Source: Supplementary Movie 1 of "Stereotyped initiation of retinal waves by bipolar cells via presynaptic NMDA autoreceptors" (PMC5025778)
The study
The authors use in vivo two-photon calcium imaging, patch-clamp recording, optogenetics and drugs in intact zebrafish larvae to study spontaneous activity in the developing retina, and ask what part bipolar cells play in it.

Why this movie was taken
It is part of the basic description of bipolar cell activity, with no drug or stimulus described. The larva is Tg(Gal4-VP16xfz43,UAS:GCaMPHS), 3 days post-fertilization, not anaesthetized. Bipolar cells express the calcium sensor GCaMPHS (brighter when calcium rises), shown in pseudocolour; the paper analyses such movies as relative fluorescence change. Bipolar cell somata lie in the inner nuclear layer, and their axon terminals in the inner plexiform layer. Single panel; in the paper's figures dorsal is up and temporal is right, probably so here too. Images were acquired at 1–2 Hz; the printed clock runs from 0.0 to 523.6 s. Replay is 30 frames/s. No scale bar is visible in the frames supplied.

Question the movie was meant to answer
Do bipolar cells show calcium activity without stimulation at this age, and if so, where, when and in what pattern?

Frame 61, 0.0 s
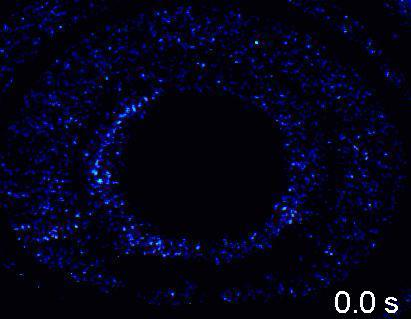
This is the retina of a living 3-day-old zebrafish larva, wrapped around its lens, which is the dark, unlabelled disc in the centre. Bipolar cells are the excitatory link from photoreceptors to amacrine and ganglion cells. When a bipolar cell depolarizes, voltage-gated calcium channels open, mainly at its axon terminal, and the calcium that enters triggers glutamate release. GCaMPHS reports that calcium, in somata of the inner nuclear layer and in terminals of the inner plexiform layer, nearer the lens.

At this age the circuit is still being wired and vision is only beginning. In other developing vertebrate retinas, neurons generate spontaneous waves before vision matures, and the late, glutamate-dependent ones point to bipolar cells as a possible source. The experiment asks whether bipolar cells are active without a stimulus, and whether they act singly, in local groups or in a travelling sequence.

For now the population appears near rest: signal is sparse and speckled across the retina, with no coherent bright domain. It is modestly higher in a thin arc beside the lens, probably on the nasal side, and in weaker patches ventrally. These may be terminals with slightly raised calcium, but a single frame cannot separate that from uneven baseline or noise.

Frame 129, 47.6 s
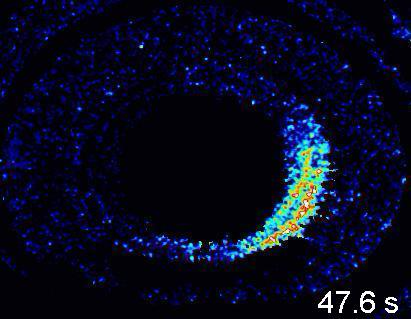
Bipolar cells have ignited locally in the ventral-temporal retina, and the activity has grown into a broad group of neighbours, without a described stimulus. A short row of terminals brightens by 43.4 s. It lengthens by 44.8 s while still confined mainly to the lens-side, inner part of the inner plexiform layer; the outer part joins by 46.2 s, and by 47.6 s recruitment reaches dorsally up the temporal band and ventrally along the rim.

This graded growth from a small focus fits neighbours exciting one another, probably through gap junctions or glutamate, better than independent firing or one simultaneous shared input. The inner terminals probably belong to ON bipolar cells, which lead glutamate-driven waves in mouse retina (PMC4861735). The outer retina, where the somata lie, shows little change, so calcium enters mainly at terminals, where it should promote glutamate release.

A much fainter rise came earlier: ventral-temporal, ventral and nasal terminals were slightly raised at 0 s, then dorsal ones from about 3 to 7 s. Dorsal terminals were quiet at first, so this was not simply a fading tail; a weak travelling event is likelier, though slight tissue movement is not excluded. The population then stayed near baseline until about 42 s.

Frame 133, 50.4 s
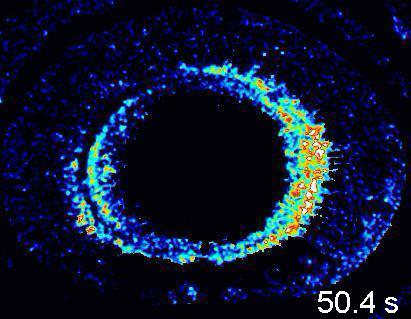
The bipolar cell activity is spreading as a wave with two fronts. From the ventral-temporal group, terminals are recruited dorsally along the temporal inner plexiform layer and, in parallel, along the ventral rim, reaching the ventral-nasal retina by 49.0 s. By 50.4 s nearly the whole ring is active, except a weak dorsal-nasal stretch. Neighbour-to-neighbour recruitment, by gap junctions or glutamate, would produce this order. Nasal terminals also light up in sequence, the ventral-nasal end first, as a passing front would do. Most of that arc follows within 1.4 s, though, so either the front moves faster there or a second initiation or shared input helps.

The first group stays bright, so calcium is prolonged or the sensor decays slowly. Nasally, GCaMPHS resolves a thin continuous layer with spots on its lens side and discrete spots outside it, probably terminals at different depths of the inner plexiform layer. A fainter rise in the outer ventral-temporal retina may be somata or dendrites.

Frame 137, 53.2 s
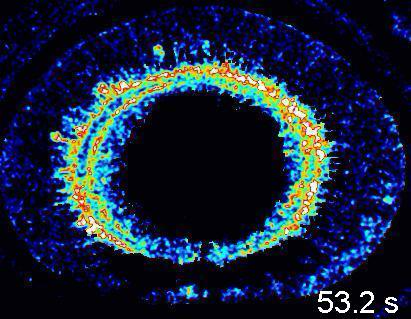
The wave has closed the ring: bipolar terminals in the last quiet, dorsal-nasal stretch were recruited mostly within 1.4 s, as the active regions on either side joined. About 8 s separate this from the first sign of activity at 43.4 s. Calcium then kept building dorsally and nasally, while the ventral-temporal group, active first, is slightly weaker in places, perhaps beginning to recover.

Nasally, two bands of terminals now separate within the inner plexiform layer. The inner band was already nearly continuous when the outer was still patchy; the outer filled in by 53.2 s. These probably correspond to ON and OFF sublaminae, so ON terminals may lead here, as the inner terminals did at the ventral-temporal start and as ON ganglion cells do in late mouse waves (PMC4861735), although weaker sensor expression or slower calcium in the outer band could also explain the lag.

Calcium rises in some cell bodies too: a rounded nasal cell joined to the band by a thin process, probably its axon, and another lying dorsally outside the band both brighten by 51.8 s, together with their neighbouring terminals.

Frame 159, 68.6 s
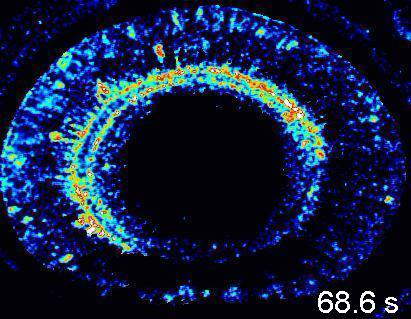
Bipolar cells are now leaving the wave in roughly the order they joined it: ventral-temporal terminals, active first, have returned near baseline, as has the ventral rim, while dorsal and nasal terminals remain active but weaker. Much of the ventral-temporal fall came in the last 2.8 s, after nearly 20 s of raised calcium. That makes slow sensor decay a poor explanation for the long signal; prolonged depolarization and calcium entry, then repolarization or inhibition, are more likely.

Calcium also rose in the outer retina, first ventral-temporally, then nasally and dorsally between about 53 and 62 s. Signal around dark, round centres suggests somata with sensor-poor nuclei; the outermost signal may include dendrites. Thin radial processes, probably axons, link this layer to the terminals. Somata thus follow their region's terminals by several seconds, perhaps through weaker or slower calcium entry, so the lag does not prove that excitation begins at terminals. Ventral-temporal somata have since dimmed; nasal ones remain raised.

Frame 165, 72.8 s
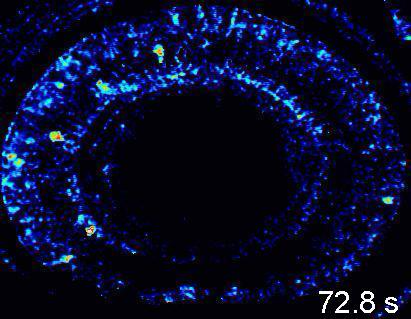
The wave is ending at the synapses: dorsal and nasal bipolar terminals have fallen close to baseline within about 4 s, while many cell bodies stay raised. Signal retreated first from both ends of the active arc, temporal and ventral-nasal. Between 70.0 and 71.4 s both nasal bands then collapsed, and by 72.8 s only weak dorsal and dorsal-nasal strands remained. The dorsal-nasal stretch, recruited last, is thus among the last to recover. Each region stayed active for roughly 20 s, so cells may share a built-in limit on depolarization, though spreading inhibition or loss of mutual excitation could also end it.

The rounded nasal cell stays bright as its axon and neighbouring terminals fade. The fast fall at terminals shows the sensor can report a quick drop, so somatic calcium is probably cleared more slowly. In goldfish bipolar cells, membrane pumps clear terminal calcium; small terminals would empty faster than somata. Persistent somatic signal therefore need not mean continuing glutamate release.

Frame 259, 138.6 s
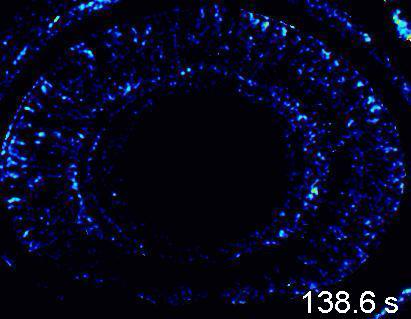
The bipolar population has returned to rest and stays there: no wave crosses the retina between about 84 and 139 s. Each region held its terminal calcium for roughly 20 s in the last wave, so another of that size would be hard to miss. The bright cell bodies cleared mostly within 11 s; a nasal outer pair was still faintly raised at 84 s and had faded by 95 s, while a temporal cell declined more slowly, reaching near baseline only by about 110 to 130 s. This supports slower clearance in somata than in terminals, differing from cell to cell, without a new round of excitation.

Activity is therefore episodic, not continuous. The pause may be a refractory period, perhaps from depleted glutamate vesicles or lingering inhibition, or simply waiting for a rare initiation; one gap cannot tell these apart.

The weak nasal strand in the inner plexiform layer is doubtful as activity, because tissue outside the retina brightens too, suggesting slight drift. A small temporal spot at 138.6 s is too isolated to call an initiation.

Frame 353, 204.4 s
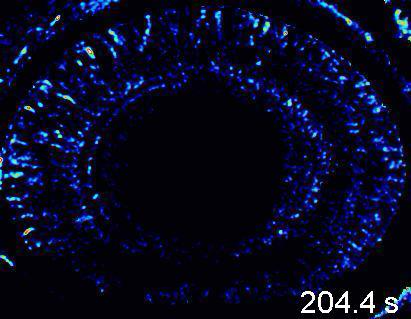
The bipolar population stays at rest, with no wave from 138.6 to 204.4 s. About 130 s have now passed since the last wave left the terminals. The recording held only about 43 s before the first wave and opened during faint activity, so it offers no complete earlier pause to compare; a refractory period and a rare, irregular initiation both remain possible.

The small temporal spot in the inner plexiform layer is persistent: it stays in place and is brightest between about 172 and 186 s, then is largely lost by 193 s, when another spot brightens ventrally. These may be one or a few terminals with raised calcium, or terminals drifting through focus. Either way, neighbours are not recruited, so a wave probably needs enough cells active together.

Radial elements in the nasal and dorsal outer retina, probably somata and processes, brighten gradually. They were absent at the start, and tissue outside the retina brightens in step, so slow drift is more likely than calcium.

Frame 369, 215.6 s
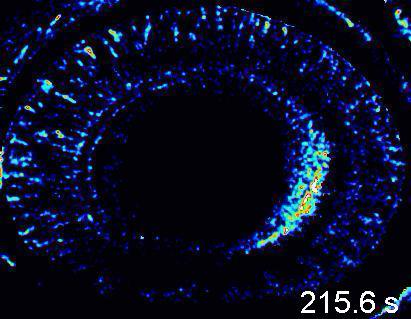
A second wave is starting: a contiguous group of bipolar terminals in the ventral-temporal retina, where the first wave began, becomes active together between 214.2 and 215.6 s, about 140 s after the last wave left the terminals. Repeated onset here suggests a locally favoured starting site, although two waves are few. In zebrafish larvae, temporal retina also holds a specialised high-acuity area (PMC7383236), so denser or more excitable circuitry could explain the bias, but that is a guess.

A short row of terminals looks slightly brighter at 210.0 s within the future domain, but it stays within ordinary flicker and does not grow before 214.2 s, so a slow build-up is not supported. GCaMPHS is now strongest on the band's outer side, nearer the somata, whereas inner terminals led here in the first wave; an ON lead is therefore not a fixed rule, or it passed between frames. Somata in the outer retina remain unchanged, again consistent with terminal calcium rising first. The rest of the ring is quiet, so spread is not yet shown.

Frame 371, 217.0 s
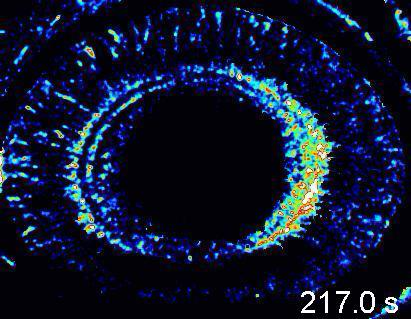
The bipolar population turns its local onset into a second retina-wide wave: within 1.4 s, terminals are recruited dorsally along the temporal inner plexiform layer, nasal terminals rise too, and calcium keeps climbing in the ventral-temporal group. The dorsal arm grades from strong near that group to weak at the dorsal midline, as expected if active terminals excite their neighbours.

The nasal arc is harder to explain by a single front, because its terminals are brighter than the ventral and dorsal stretches separating them from the temporal group. A fast front may cross weakly responding stretches, or a second initiation or shared input may be involved. The first wave left the same ambiguity.

Both nasal bands rise together, and the outer is at least as bright, especially ventral-nasally, so the nasal ON lead I proposed earlier is not repeated. Somata show no clear rise yet, again fitting terminals first.

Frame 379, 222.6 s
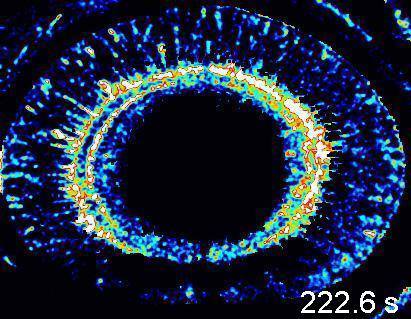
Bipolar cells complete a second retina-wide wave: by 218.4 s, dorsal terminals bridge the temporal and nasal active regions, and calcium then climbs more slowly through 222.6 s. Recruitment took roughly 3 s, against 6 to 8 s in the first wave, so excitation spread faster this time. The first wave also joined its two sides dorsally or dorsal-nasally, so the route from a ventral-temporal start looks partly reproducible. Because both sides brightened together within one 1.4 s step, a separate nasal initiation remains possible.

The ventral midline fills more gradually and stays weakest. It responded more strongly in the first wave, and its background has dimmed since, so part of this weakness may be that tissue leaving the focal plane. The lens-side part of the temporal band dims slightly while its outer part stays at its peak, so terminals at different depths, probably of different bipolar types, do not hold calcium equally.

Two rounded cells beside the outer nasal and dorsal-nasal band, probably somata, brighten by 218.4 s with neighbouring terminals, so the somatic lag of several seconds does not apply to every cell. The rest of the outer retina follows more slowly: its ventral-temporal part has already more than doubled by 222.6 s, with the nasal and dorsal parts only beginning to rise.

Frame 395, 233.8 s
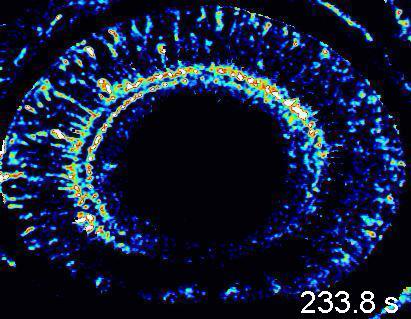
Bipolar terminals are again shutting off in regional order after a sustained plateau. The ventral-temporal group, active first, holds raised calcium at both depths until about 229.6 s, then drops close to baseline by 233.8 s. The weakly recruited ventral rim fades too, and signal now retreats dorsally along the temporal inner plexiform layer, while dorsal and nasal terminals remain active but weaker.

Ventral-temporal activity lasted roughly 17 s, a little shorter than the first wave's 20 s. A plateau with an abrupt end suggests that depolarization is actively terminated, perhaps by potassium currents or inhibition, or collapses once mutual excitation falls too low; passive calcium decay alone fits poorly.

The outer retina peaked during the plateau, ventral-temporally by about 225 s and nasally and dorsally by about 228 s, several seconds behind the terminals, and somata and radial processes there stay raised as terminals fall. This repeats the late rise and slower recovery of the first wave. Tissue outside the retina changes little, so drift is a less likely explanation.

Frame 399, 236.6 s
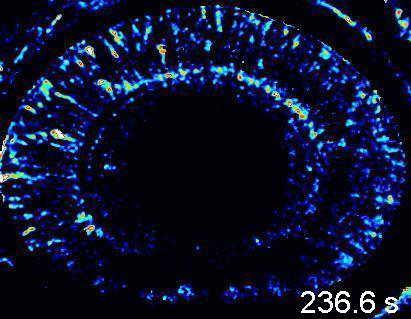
The second wave is now ending at most bipolar terminals. Nasal terminals at both depths fall sharply along their whole arc by 235.2 s and are close to baseline by 236.6 s, leaving a weakening, broken strand from dorsal-nasal to dorsal-temporal retina. Nasal terminals joined about 1 to 4 s after the ventral-temporal group and shut off with a similar delay, so each region again stays active for roughly 18 s. That repeatability favours a built-in limit on depolarization, although the near-synchronous nasal collapse also fits shared inhibition or sudden loss of mutual excitation.

The dorsal strand lies mainly in the outer band, while the inner band is almost gone. Outer terminals may recover later, but they were also brighter dorsally beforehand, so similar decay could leave more signal. The dorsal-temporal remnant likewise began very bright.

The rounded nasal cell and several dorsal cells with radial processes stay raised, as does a small ventral-nasal cluster, perhaps slower-clearing somata or terminals.

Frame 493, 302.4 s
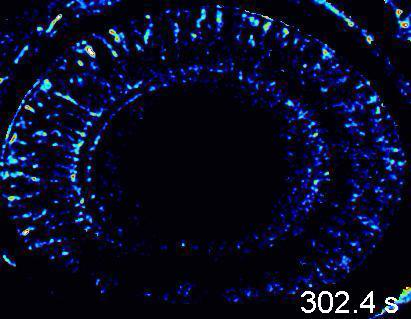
The bipolar population is back at rest, and no third wave appears in the roughly 65 s after the second left most terminals. The dorsal strand and ventral-nasal cluster fade by about 248 s, as do most of the rounded nasal cell's signal and a dorsal-nasal cell with a process; a nasal cell at the retinal margin clears more slowly. Many outer dorsal and nasal cells barely change after about 250 s. They had already been visible before this wave, yet were absent when recording began, and they built up in step with tissue outside the retina, so slow drift explains them better than lingering wave calcium.

Both nasal terminal bands dip slightly below their pre-wave level just after the wave, then return by about 258–269 s as thin, stable layers; ventral-temporal terminals dip and recover too. These layers do not grow into an event. The outer retina and surrounding tissue show no matching dip, so this may be a post-wave undershoot, through lingering hyperpolarization or continued calcium extrusion, laid over the slow drift. Such an undershoot could help keep waves apart, but that is a guess.

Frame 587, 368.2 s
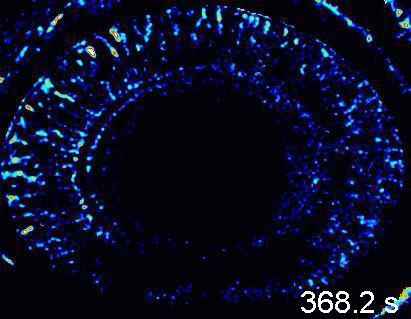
The bipolar population stays at rest, and no wave crosses the retina between 302.4 and 368.2 s. About 130 s have now passed since the second wave left most terminals, close to the roughly 140 s pause before it, yet the ventral-temporal starting region shows no build-up. Instead, the weak temporal signal in the inner plexiform layer declines gradually through the interval. If this is calcium, resting level there does not climb steadily toward threshold; initiation more likely depends on a sudden, local recruitment. A small focus shift could also explain the fading.

Nasal terminals keep two thin layers for about 100 s without igniting, so their refilling after the second wave has levelled off without bringing the next one. Many outer nasal and dorsal cells also remain visible and hardly change. Because they were not visible when recording began, they probably reflect tissue that has shifted slightly since then, not sustained activity.

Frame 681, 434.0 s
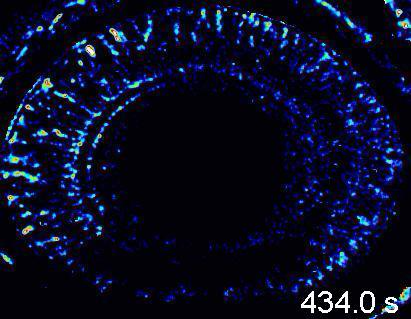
The bipolar population remains at rest, with no wave from 368.2 to 434.0 s. About 197 s have now passed since the second wave left most terminals, clearly longer than the roughly 140 s pause before it. Waves therefore don't follow a fixed clock here. If there is a refractory period, its end may permit a wave without triggering one; the next would then wait for a rare local initiation. The ventral-temporal starting site shows only weak, shifting spots that recruit no neighbours.

Nasal terminals keep their two layers, and the outer one becomes more continuous dorsal-nasally between about 400 and 434 s, while temporal inner plexiform signal fades. Some nasal cell bodies also look crisper, so a slight tilt or shift of the tissue explains these slow, opposite trends better than regional calcium changes. They are much slower than the dip and refilling in the half minute after the last wave, so the two probably have different causes.

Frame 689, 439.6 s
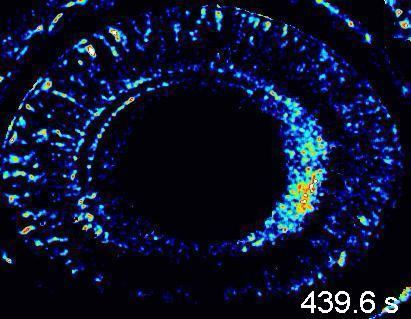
A third wave has begun in the ventral-temporal bipolar population, about 200 s after the second left most terminals. The starting region looks quiet at 436.8 s, with only isolated specks; a short row of terminals is active by 438.2 s, and by 439.6 s a broad, contiguous group has joined. This growth from a small focus supports sudden, regenerative recruitment over slow build-up. All three waves first appear here, strengthening the case for a favoured starting site, while the unequal pauses (about 140 and 200 s) fit rare, irregular ignition.

GCaMPHS peaks in a ventral-temporal core, where the row first appeared, and weakens both dorsally and ventrally, as expected if excitation spreads both ways from that core. The strongest signal is again toward the outer side of the inner plexiform layer, though inner terminals are active too, so the inner lead of the first wave is not repeated. Most somata are unchanged, so terminal calcium again rises first.

A small ventral-nasal terminal group also brightens modestly, beyond a barely active ventral rim. Weakly responding terminals may carry the front between them, or a second site may be igniting.

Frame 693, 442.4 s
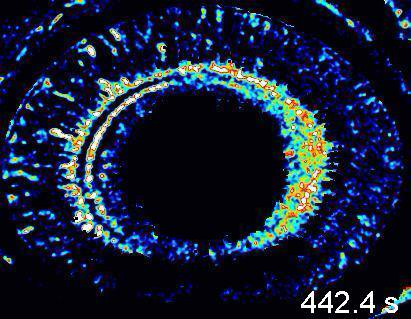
The bipolar population turns its third local onset into a retina-wide wave. Within 1.4 s, by 441.0 s, terminals are recruited dorsally along the temporal inner plexiform layer, across the dorsal retina and along the whole nasal arc; by 442.4 s calcium mainly climbs further, most clearly dorsally. The ventral midline stays weak and fills only partly from both sides, as in the second wave, so the dorsal route is again the stronger link.

The ventral-nasal group that had begun to brighten at 439.6 s is now among the strongest. Early recruitment there was therefore probably real, supporting a second ignition or shared input, though a fast front could still have been missed between frames.

Nasally, both main bands rise together, and a sparse third row appears nearer the lens, probably deeper-stratifying terminals. The rounded nasal cell and its axon join by 441.0 s, and a dorsal soma brightens by 442.4 s, while most somata still change little.

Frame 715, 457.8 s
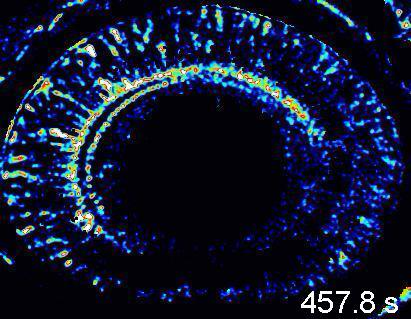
The third wave has passed from plateau to shutdown, and recovery runs as a visible front. Terminals hold raised calcium around most of the ring until about 450.8 s. The ventral-temporal group and ventral rim then weaken by 453.6 s and are nearly quiet by 455.0 s. Signal next retreats dorsally up the temporal inner plexiform layer, ending at a dorsal-temporal boundary at 457.8 s. This sweep takes several seconds, longer than recruitment did, as expected if neighbouring terminals switch off when their own depolarization ends or mutual support fails.

Ventral-temporal activity lasted about 15 s, against roughly 20 and 17 s before, although the preceding pause was the longest. Longer rest therefore does not simply buy a longer wave.

Nasal terminals weaken mostly after 455.0 s, but the early-rising ventral-nasal cluster stays bright, so onset order does not predict recovery everywhere; slower clearance is likely there, as in the second wave. Nasal and dorsal somata and radial processes again rise during the plateau and outlast many terminals.

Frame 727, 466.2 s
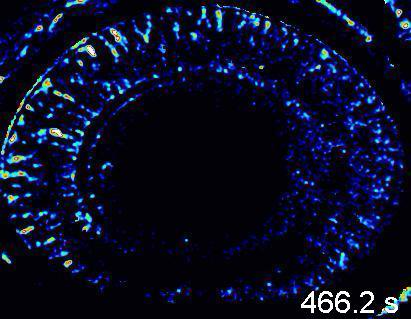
Bipolar cells end the third wave here. Nasal terminals at both depths lose most of their calcium between 457.8 and 459.2 s, the dorsal outer band by 460.6 s, and the ring is near baseline by 466.2 s. Nasal activity lasted about 17 s, close to the second wave, which again favours a built-in limit on depolarization.

The recovery front I described does not keep sweeping: the dorsal-temporal arc fades in place along its length, and terminals beside the boundary are among the last bright ones. Remaining terminals therefore probably switch off nearly together, through shared inhibition or collapse of mutual excitation. The slower fade after 460.6 s looks more like calcium extrusion and sensor decay.

The ventral-nasal cluster trails its neighbours by only a few seconds, dropping between 459.2 and 462.0 s, so its delay is modest. The rounded nasal cell stays bright but shrinks in signal, again showing slower somatic clearance; many other outer cells were already visible at rest.

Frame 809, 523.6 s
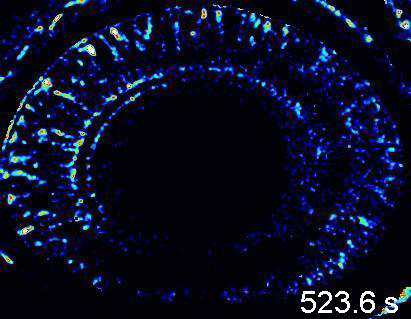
The bipolar population returns to rest and stays there to the end of the recording, with no fourth wave between 466.2 and 523.6 s; after pauses of about 140 and 200 s, that is expected. The rounded nasal cell loses most of its signal by 476 s, confirming slow somatic clearance, while many outer nasal and dorsal cells hardly change, as expected if slow tissue drift, not this wave, made them visible.

Nasal terminals again dip slightly below their pre-wave level, then refill as two thin layers, mostly by about 478 s, and level off while tissue outside the retina stays steady. A nasal layer has now returned after all three waves, and the dip below the pre-wave level was clear after the last two, which favours a brief post-wave calcium undershoot there. Temporal terminals recover only weakly and patchily.

In this one larva, then, bipolar cells fire unprompted in rare, irregular, retina-wide waves. All three were first seen ventral-temporally, kept most regional terminals active for roughly 15–20 s, and were separated by quiet. The movie cannot show what ignites them or whether they drive ganglion cells.

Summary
Bipolar cells carry photoreceptor signals to amacrine and ganglion cells, and calcium entry at their terminals promotes glutamate release. In this larva, their terminals rest near baseline for minutes, then activate together around the retina. Wave onsets were first seen by 43.4, 215.6 and 438.2 s, each ventral-temporally; the first and third grew from a short row of terminals. The first wave spread in order along both sides and closed the ring dorsal-nasally in about 8 s; the later two took only about 3 s, with a weak ventral midline that may partly reflect tissue drift. This fits neighbours exciting one another, probably through gap junctions or glutamate, although near-simultaneous nasal activation in the later waves leaves room for a second initiation or shared input.

Most terminals held raised calcium for roughly 15–20 s, the ventral midline for less in the last two waves, then fell quickly. Most were near baseline by 72.8, 236.6 and 466.2 s, with dorsal remnants fading later after the first two waves. The outer retina, where somata lie, rose in every wave, mostly several seconds later, and cleared more slowly. Quiet pauses of about 140 and 200 s separated the waves, so ignition was rare and irregular. What starts or stops a wave remains unknown.

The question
Yes: bipolar cells are active without a described stimulus, and the movie shows this clearly for one larva. Activity is strongest in terminals of the inner plexiform layer, at two or more depths, with weaker, usually later rises in the outer retina. It comes as three retina-wide waves (43.4–72.8, 215.6–236.6 and 438.2–466.2 s), with quiet between, as at 138.6, 302.4 and 434.0 s. A far fainter rise that moved to dorsal terminals in the first 7 s may be a weak local event.

The spatial pattern is only partly answered. Frames at 43.4–53.2 s best show spread, but 1.4 s steps cannot settle a single front in the later waves. Imaging light could also affect photoreceptors, and one larva cannot establish typical frequency or starting site.

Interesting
Ventral-temporal terminals are first in all three waves, and in the study's Supplementary Movie 2 events in another larva also start in ventral-temporal or temporal retina, some staying local. This may mark an excitable region. It is not the only region able to start a wave: in Supplementary Movie 3, optogenetic stimulation of temporal, dorsal or nasal terminals can each trigger one. After one temporal stimulus there, nasal terminals join within about 1 s, so fast nasal activation need not mean a second spontaneous site. Faster imaging across larvae, with local silencing, would test this.

Terminals stay active for a similar time whatever the preceding pause: the third wave follows the longest pause, yet is the shortest ventral-temporally. A built-in stop, such as potassium current, inhibition or collapse of mutual excitation, is plausible; confidence is moderate with three events. Voltage recordings while blocking each mechanism could distinguish them.

Nasal terminals dip slightly below their pre-wave level after the last two waves and refill within about half a minute, while tissue outside the retina shows no dip. This could be a calcium undershoot that delays the next wave; confidence is modest, because slow drift also builds signal in outer cells over the recording. A calcium-insensitive reference label would test the undershoot, and stimulating at different delays would test refractoriness.

